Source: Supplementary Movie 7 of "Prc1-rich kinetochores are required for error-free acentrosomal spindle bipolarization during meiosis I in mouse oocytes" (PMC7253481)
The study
The authors study how mouse oocytes, which lack centrosomes, build a two-poled spindle in meiosis I, and what kinetochore proteins do in it. Ndc80 is a kinetochore component that binds microtubules; Prc1 crosslinks antiparallel microtubules.

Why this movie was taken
It is a FRAP (fluorescence recovery after photobleaching) experiment in live mouse oocytes at prometaphase I, 1.5 h after nuclear envelope breakdown. A 488-nm laser spot bleaches one kinetochore. Left panel: SunTag-Prc1; right panel: Ndc80-SunTag. In each, the protein carries 24 GCN4 repeats that bind co-expressed scFv-sfGFP (green). Magenta is probably tdTomato-CENP-C, a kinetochore marker named in the methods. The arrowhead probably marks the kinetochore to be bleached, and the grey inset probably shows its green signal alone; the caption does not say. The first frame is labelled "prebleaching"; later labels give time, to 90 (seconds, according to the methods). No scale bar is visible.

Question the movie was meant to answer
After bleaching, does the green signal of each tagged protein change over time, and how do the two compare?

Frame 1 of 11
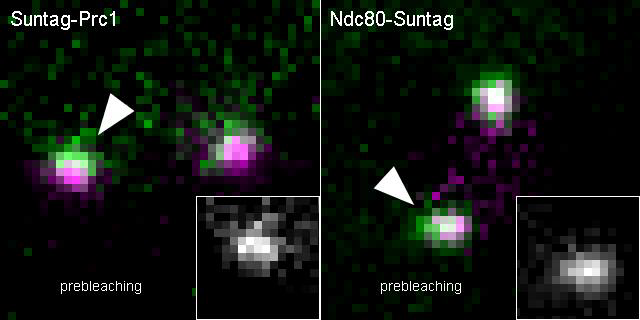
A mouse oocyte in prometaphase I has no centrosomes, so its microtubules must sort themselves into two poles around the chromosomes. Kinetochores contribute: Ndc80, anchored on the inner kinetochore that CENP-C marks, grips microtubules, while Prc1 crosslinks antiparallel ones. In mitotic cells Prc1 is best known from the anaphase midzone, so its enrichment at kinetochores this early stands out.

Before bleaching, both proteins are concentrated at kinetochores. Prc1 sits beside CENP-C, overlapping it only partly and lying toward the same side on both kinetochores, with weaker, scattered signal beyond; that is probably a soluble or microtubule-bound pool. Ndc80 overlaps CENP-C more closely against a darker surround, and its signal extends away from the other kinetochore in the pair, as expected for an outer-kinetochore protein if these are the two ends of one bivalent, which I cannot confirm here.

Bleaching one kinetochore asks whether its molecules stay put or are replaced. Return of signal would mean unbleached protein arrives from elsewhere; lasting loss would mean stable binding. Because sfGFP is carried by the scFv, exchange of scFv on the GCN4 repeats could also restore signal; Ndc80, with the same tag, helps control for that. The unbleached neighbour offers a reference for general fading.

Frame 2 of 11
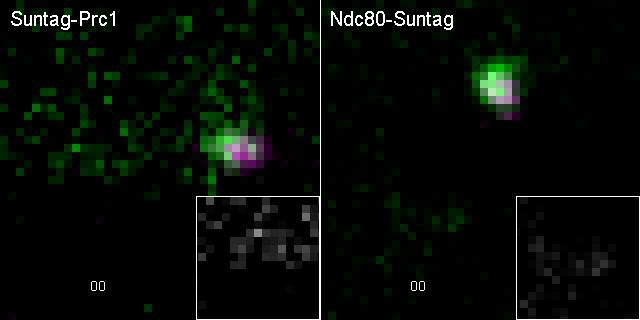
The laser pulse has silenced the fluorophores on one kinetochore in each oocyte, setting the zero point of the experiment. Its Prc1 or Ndc80 molecules are presumably still bound but now dark: the compact signal at the target is gone, leaving only faint, scattered specks. The neighbouring kinetochore keeps more than 90% of its Prc1 or Ndc80 signal, so that loss is local.

CENP-C has also vanished from the target. Since CENP-C is immobile at kinetochores in mitotic chicken cells [PMC8942963], the pulse probably bleached tdTomato too, rather than removing CENP-C. The CENP-C loss is less local, though: the neighbour lost roughly a third of its CENP-C signal in both oocytes, and the weak signal between the two Ndc80 kinetochores disappeared. Stray laser light, a reversible dark state of tdTomato or a change of focus could each do this. Without that landmark, a small movement or focus shift of the target is harder to exclude.

Scattered Prc1 signal still surrounds the bleached site, mostly on the side where Prc1 flanked CENP-C, and is sparser around Ndc80. This pool could supply unbleached Prc1, but no recovery can be judged yet.

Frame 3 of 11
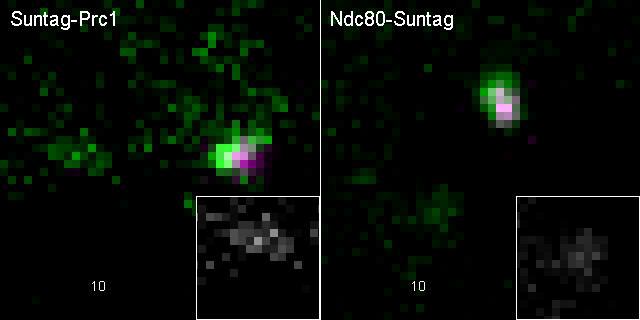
Ten seconds after the pulse, a little unbleached signal may be gathering at the bleached kinetochore in both oocytes, though it is too early to say that either protein is exchanging. The scattered Prc1 specks have drawn into a small, uneven patch near the target, and the Ndc80 target now carries a dim, more coherent haze. Both remain far weaker than their unbleached neighbours.

If real, the Prc1 patch would fit binding from the surrounding pool. The Ndc80 haze warns against that reading alone: in other cells Ndc80 is held stably during mitosis, so a faint return could come from scFv-sfGFP exchanging on the GCN4 repeats, from molecules the pulse spared, or from the kinetochore shifting in focus. The neighbouring Prc1 kinetochore also brightened without being bleached, so focus or noise alone can cause changes of this size. CENP-C remains undetectable at both targets, leaving their exact positions uncertain.

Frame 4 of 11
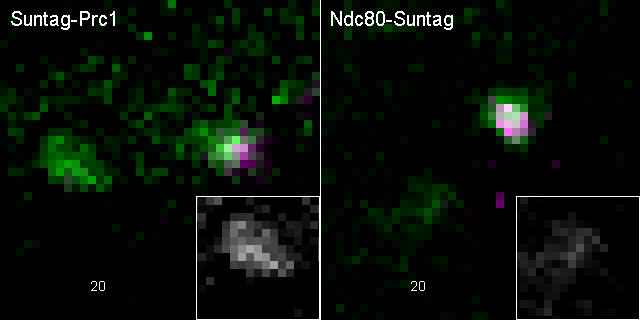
Prc1 at the bleached kinetochore is now probably being replaced by unbleached molecules: within 20 s of the pulse, the weak, uneven patch has become a brighter, continuous, elongated cluster carrying roughly half of the lost signal. General brightening or better focus is a less likely cause, because the unbleached neighbour did not brighten and even looks somewhat weaker, perhaps through movement or focus. The replacements probably come from the scattered pool, with dark Prc1 leaving as fluorescent Prc1 binds, although new Prc1 adding to free sites would look the same.

Ndc80 behaves differently. Its target keeps only a dim, spread-out haze, about 15% of the lost signal and little more than at 10 s, while its neighbour stays bright. This suggests that few Ndc80 molecules have been exchanged. It also weakens scFv-sfGFP exchange as the explanation for Prc1's return, since the same tag should then have restored Ndc80 similarly, provided free scFv is comparable in both oocytes.

A very faint trace of CENP-C has appeared at the Prc1 target, on the side of the cluster where CENP-C lay before bleaching. It is only about 5% of the original CENP-C signal, so spared tdTomato coming back into view cannot account for the much larger Prc1 gain. CENP-C is still missing at the Ndc80 target.

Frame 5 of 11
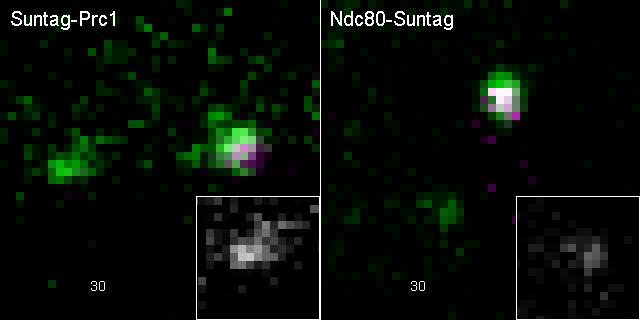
The bleached kinetochore still holds the fluorescent Prc1 it regained, but at 30 s the gain since 20 s is not clear. Prc1 now forms a tighter bright core with a ragged arm, instead of the elongated cluster. Its brightest part has grown slightly brighter while its extent has shrunk, so this could be rearrangement on the kinetochore or nearby microtubules, or simply a tilt or focus change. The unbleached neighbour is brighter again, so I would not count the brighter core as further exchange. That the signal has persisted across two time points does strengthen the case for replacement.

Ndc80's haze has condensed into a small, dim spot, still far below its neighbour. That neighbour also looks brighter, so better focus may explain much of the sharpening. The spot probably marks the kinetochore itself, carrying a minor fluorescent fraction: spared molecules, limited scFv exchange or slow Ndc80 turnover. Most Ndc80 there still appears to be the bleached population.

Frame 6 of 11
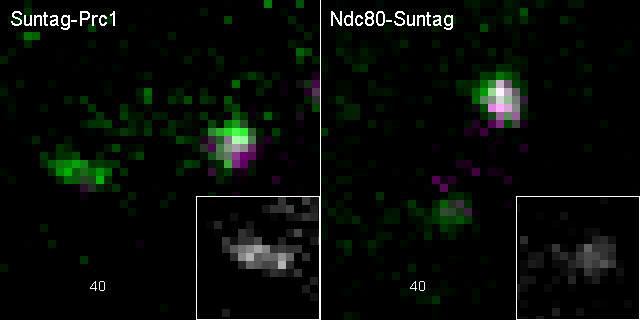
The bleached kinetochore keeps its fluorescent Prc1 at 40 s, with no further gain and perhaps slightly less than at 30 s. The 30 s core has given way to an elongated band with two brighter ends, so that tightening was transient, probably from kinetochore or microtubule movement, tilt or focus. Replacement therefore looks fastest in the first 20 s and slower since, although one noisy kinetochore cannot show a true plateau.

The faint CENP-C trace at the Prc1 target is a little clearer, lying along one edge of the band. This restores the side-by-side arrangement seen before bleaching and supports Prc1 returning to the kinetochore itself. It remains under a tenth of the original CENP-C signal, far behind Prc1, and probably reflects spared or recovering tdTomato rather than new CENP-C. At the Ndc80 target, CENP-C appears for the first time since the pulse, overlapping the haze. Similar specks have returned between the two Ndc80 kinetochores, so it is a weaker landmark there.

Ndc80 has spread slightly without clearly brightening, holding about a quarter of its lost signal, and remains far below its neighbour. Most of its bleached molecules probably remain bound.

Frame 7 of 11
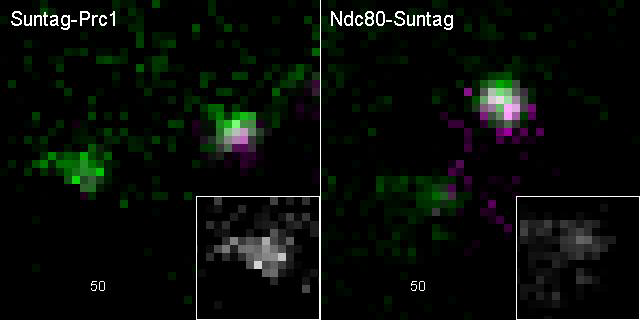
The bleached kinetochore keeps its regained Prc1 at 50 s, back to about the level of 20 and 30 s. The band has filled out into a broader cluster with a ragged arm pointing away from the neighbouring kinetochore, whose own Prc1 has not brightened, so a general focus gain is an unlikely cause. The change is still no larger than earlier fluctuations, and an arm also appeared at 30 s, so movement or tilt could explain the shape. A faint CENP-C trace persists at the cluster's edge farther from most of the scattered Prc1, modestly supporting Prc1's return to the kinetochore itself.

Ndc80 holds steady: its haze is looser, but its brightest part is as strong as at 40 s, about a quarter of the lost signal, while its neighbour stays bright. The looser outline probably reflects a small shift or tilt of the target rather than loss of protein. CENP-C at its edge cannot be separated from the specks that have strengthened between the two kinetochores, so it does not confirm the target's position. Since these specks had disappeared with the pulse, their return suggests that focus or tdTomato's state is changing along the whole chromosome pair, and Ndc80 changes here need reading with that in mind.

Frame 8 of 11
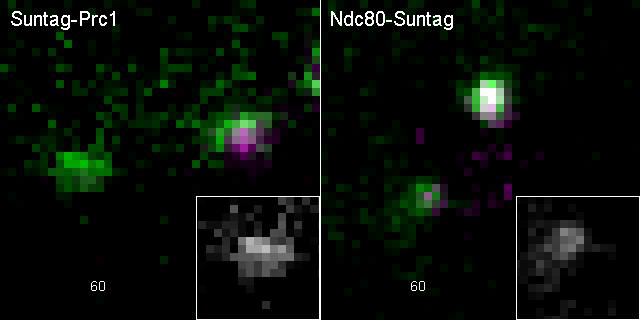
Ndc80 signal at the bleached kinetochore rises clearly at 60 s, the first distinct gain since the early haze. A compact Ndc80 spot now overlaps a small CENP-C cluster and extends beyond it on the side away from the neighbour, matching the layout before bleaching. The target is about 40% brighter than at 50 s, against roughly 10% for its neighbour, so a focus gain shared by the pair does not explain it. CENP-C has grown at the target in the same step, however. As CENP-C is immobile at mitotic kinetochores in other cells, a joint rise favours the target coming better into focus on its own, perhaps by tilt, over exchange of both proteins. Slow Ndc80 or scFv-sfGFP exchange remains possible. With nearly 40% of the lost signal back, the target is still well below its neighbour, so much of its Ndc80 is probably still the bleached population.

The bleached kinetochore retains its regained Prc1, now as a broad, more even cluster. The arm seen at 50 s has gone, so it was transient. The neighbour's Prc1 has dimmed, yet any further gain at the target remains within earlier fluctuations.

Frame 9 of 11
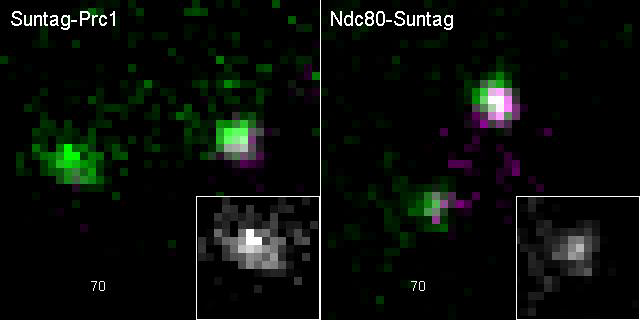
The bleached kinetochore reaches its strongest Prc1 signal since the pulse at 70 s, a bright core within a looser fringe that carries about 80% of the lost signal. I would not read the whole step as new exchange: the unbleached neighbour's Prc1 has also brightened, by nearly half, and become more compact. The neighbour's CENP-C stayed the same, so a simple focus gain does not fit well. The kinetochores may have tilted, bringing their Prc1-rich sides into the imaged plane, or both may have gained Prc1. The core is well above the one seen at 30 s, so some slow recovery after the first 20 s is possible.

Ndc80 has gained again, to nearly half of its lost signal, as a small, bright-centred spot, while its neighbour dimmed slightly. CENP-C beside it, toward the neighbour, has strengthened too, and the neighbour's CENP-C is back near its level before bleaching. This shared return of CENP-C points to the pair moving back into focus or to tdTomato recovering from a dark state. Focus could therefore supply part of the Ndc80 gain, although the neighbour's Ndc80 did not rise with it. Slow Ndc80 or scFv exchange would also fit.

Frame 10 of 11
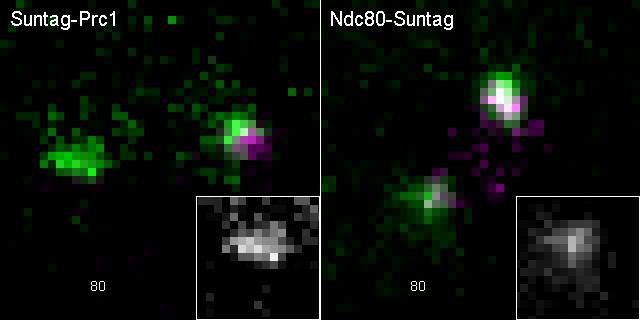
The bleached kinetochore still carries its regained Prc1 at 80 s. The bright core of 70 s has flattened into a more even, elongated band and lost about a tenth of its strength, but it remains brighter than at any time up to 60 s. Part of the 70 s gain has therefore lasted. The unbleached neighbour's Prc1 has dimmed again while its CENP-C is unchanged, which supports tilt or local rearrangement behind part of the 70 s brightening. The target's Prc1 has now persisted for about a minute since its early rise, while its shape keeps fluctuating. CENP-C there is a diffuse, faint trace, so it places the band on the kinetochore only loosely.

Ndc80 continues to return, to somewhat more than half of the lost signal, though it stays well below its neighbour. A CENP-C cluster overlaps its spot, so the kinetochore is probably in view. The spot has brightened modestly and its fringe has spread away from the neighbour, without a matching rise in CENP-C. That fits slow addition of fluorescent Ndc80 or scFv-sfGFP a little better than a focus gain, but the step is small and the neighbour's Ndc80 brightened slightly too.

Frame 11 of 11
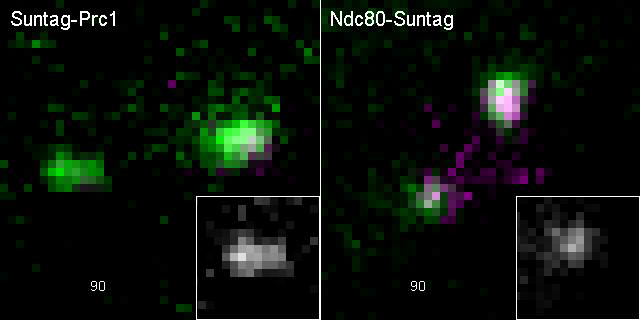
The bleached kinetochore ends the movie still holding its regained Prc1, about 70% of what the pulse removed, in a more compact band no brighter overall than at 80 s. A faint CENP-C trace lies along its edge, on the side where CENP-C lay before bleaching, at only about a tenth of its original strength. The unbleached neighbour's Prc1 has brightened by about half and broadened strongly while its CENP-C held steady, so focus alone is unlikely; tilt or added Prc1 could explain it. The target did not follow, so the neighbour is an unreliable yardstick for how complete recovery is.

Ndc80 has tightened into a spot overlapping a clearer CENP-C cluster, with no further gain. It carries about half of its lost signal and remains well below its neighbour.

Over 90 s, then, Prc1 regained about half its signal within 20 s and somewhat more later, whereas Ndc80 had only about 15% at 20 s and climbed gradually to about half. CENP-C at the Ndc80 target returned almost in step, to a similar fraction, although CENP-C is immobile in mitotic chicken cells [PMC8942963]. Part of Ndc80's rise is therefore probably focus or another change common to both signals, and its true turnover may be smaller than it looks. CENP-C stayed mostly dark at the Prc1 target, so that explanation fails for Prc1. The contrast fits faster Prc1 binding at the kinetochore and slower Ndc80 exchange, although one kinetochore each cannot give reliable rates.

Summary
In an oocyte without centrosomes, microtubules must sort into a bipolar spindle around the chromosomes. This movie asks how firmly two proteins sit at kinetochores during that process. Before bleaching, Prc1 flanked CENP-C amid scattered signal, probably a soluble or microtubule-bound pool, while Ndc80 overlapped CENP-C more closely. The pulse (0 s) removed most signal from one kinetochore in each oocyte, along with visible CENP-C, probably by bleaching tdTomato.

Prc1 began returning by 10 s and regained about half of its lost signal by 20 s. It fluctuated around that level to 60 s, then stood higher at 70 to 90 s, at roughly 70 to 85%. Ndc80 was a dim haze at 20 s, about 15% recovered, and rose gradually, most clearly from 60 s, to about half at 80 and 90 s. CENP-C at the Ndc80 target reappeared nearly in step with it, but at the Prc1 target stayed at about a tenth. Prc1 therefore probably exchanges quickly. Ndc80 exchanges more slowly at most, because focus, spared molecules or scFv exchange could supply part of its late rise.

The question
Yes, both signals change, but at different speeds, so the movie answers the question partly. Prc1 recovers substantially and early: compare frame 2 (just after bleaching) with frame 4 (20 s), then frames 6 to 11, where it persists and drifts upward. Ndc80 recovers later and less: it is dim in frame 4, clearer from frame 8, and about half recovered in frames 10 and 11, when its neighbour has kept nearly all of its signal.

The contrast is strongest at 20 s and narrows by 90 s. CENP-C decides how to read it. In mitotic chicken cells CENP-C is immobile [PMC8942963], so its parallel return with Ndc80 suggests a shared cause, such as the kinetochore coming back into focus. The neighbour's Ndc80 did not rise similarly, so slow turnover cannot be excluded. Prc1 returned with almost no CENP-C, which favours real replacement. One kinetochore per protein, fluctuating focus, unknown display scaling and an unreliable Prc1 neighbour make these fractions approximate and rates unsafe. The shared tag makes scFv exchange an unlikely cause of the early difference, without excluding it.

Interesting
Prc1 lies to the same side of CENP-C on both kinetochores before bleaching, facing most of the scattered Prc1. It may occupy an outer kinetochore layer or adjoining microtubules. I am moderately sure of the offset, but not of its cause. Super-resolution imaging with Ndc80 and tubulin, and FRAP after microtubule depolymerization, would separate these.

The Ndc80 pair comes about 15% closer together at 20 s and again at 50 s, then widens to within about 8% of its starting spacing by 90 s, whereas the Prc1 pair stays within about 7%. If they belong to one bivalent, this could reflect reduced tension, ordinary movement or laser damage. Confidence is low, since tilt would also shorten the apparent distance. Three-dimensional tracking with mock-bleached controls would test it.

Weak CENP-C-channel signal between the two Ndc80 kinetochores is present before bleaching, disappears with the pulse and returns from about 40 s, as the neighbour's CENP-C also climbs back to its original level. The signal could be overexpressed CENP-C on chromosome arms, or background; its loss and return could be focus drift or a reversible dark state of tdTomato. In the Prc1 oocyte the neighbour's CENP-C does not recover. Confidence in the pattern is fair, in the cause low; image stacks, DNA labelling and cells without tdTomato would tell.

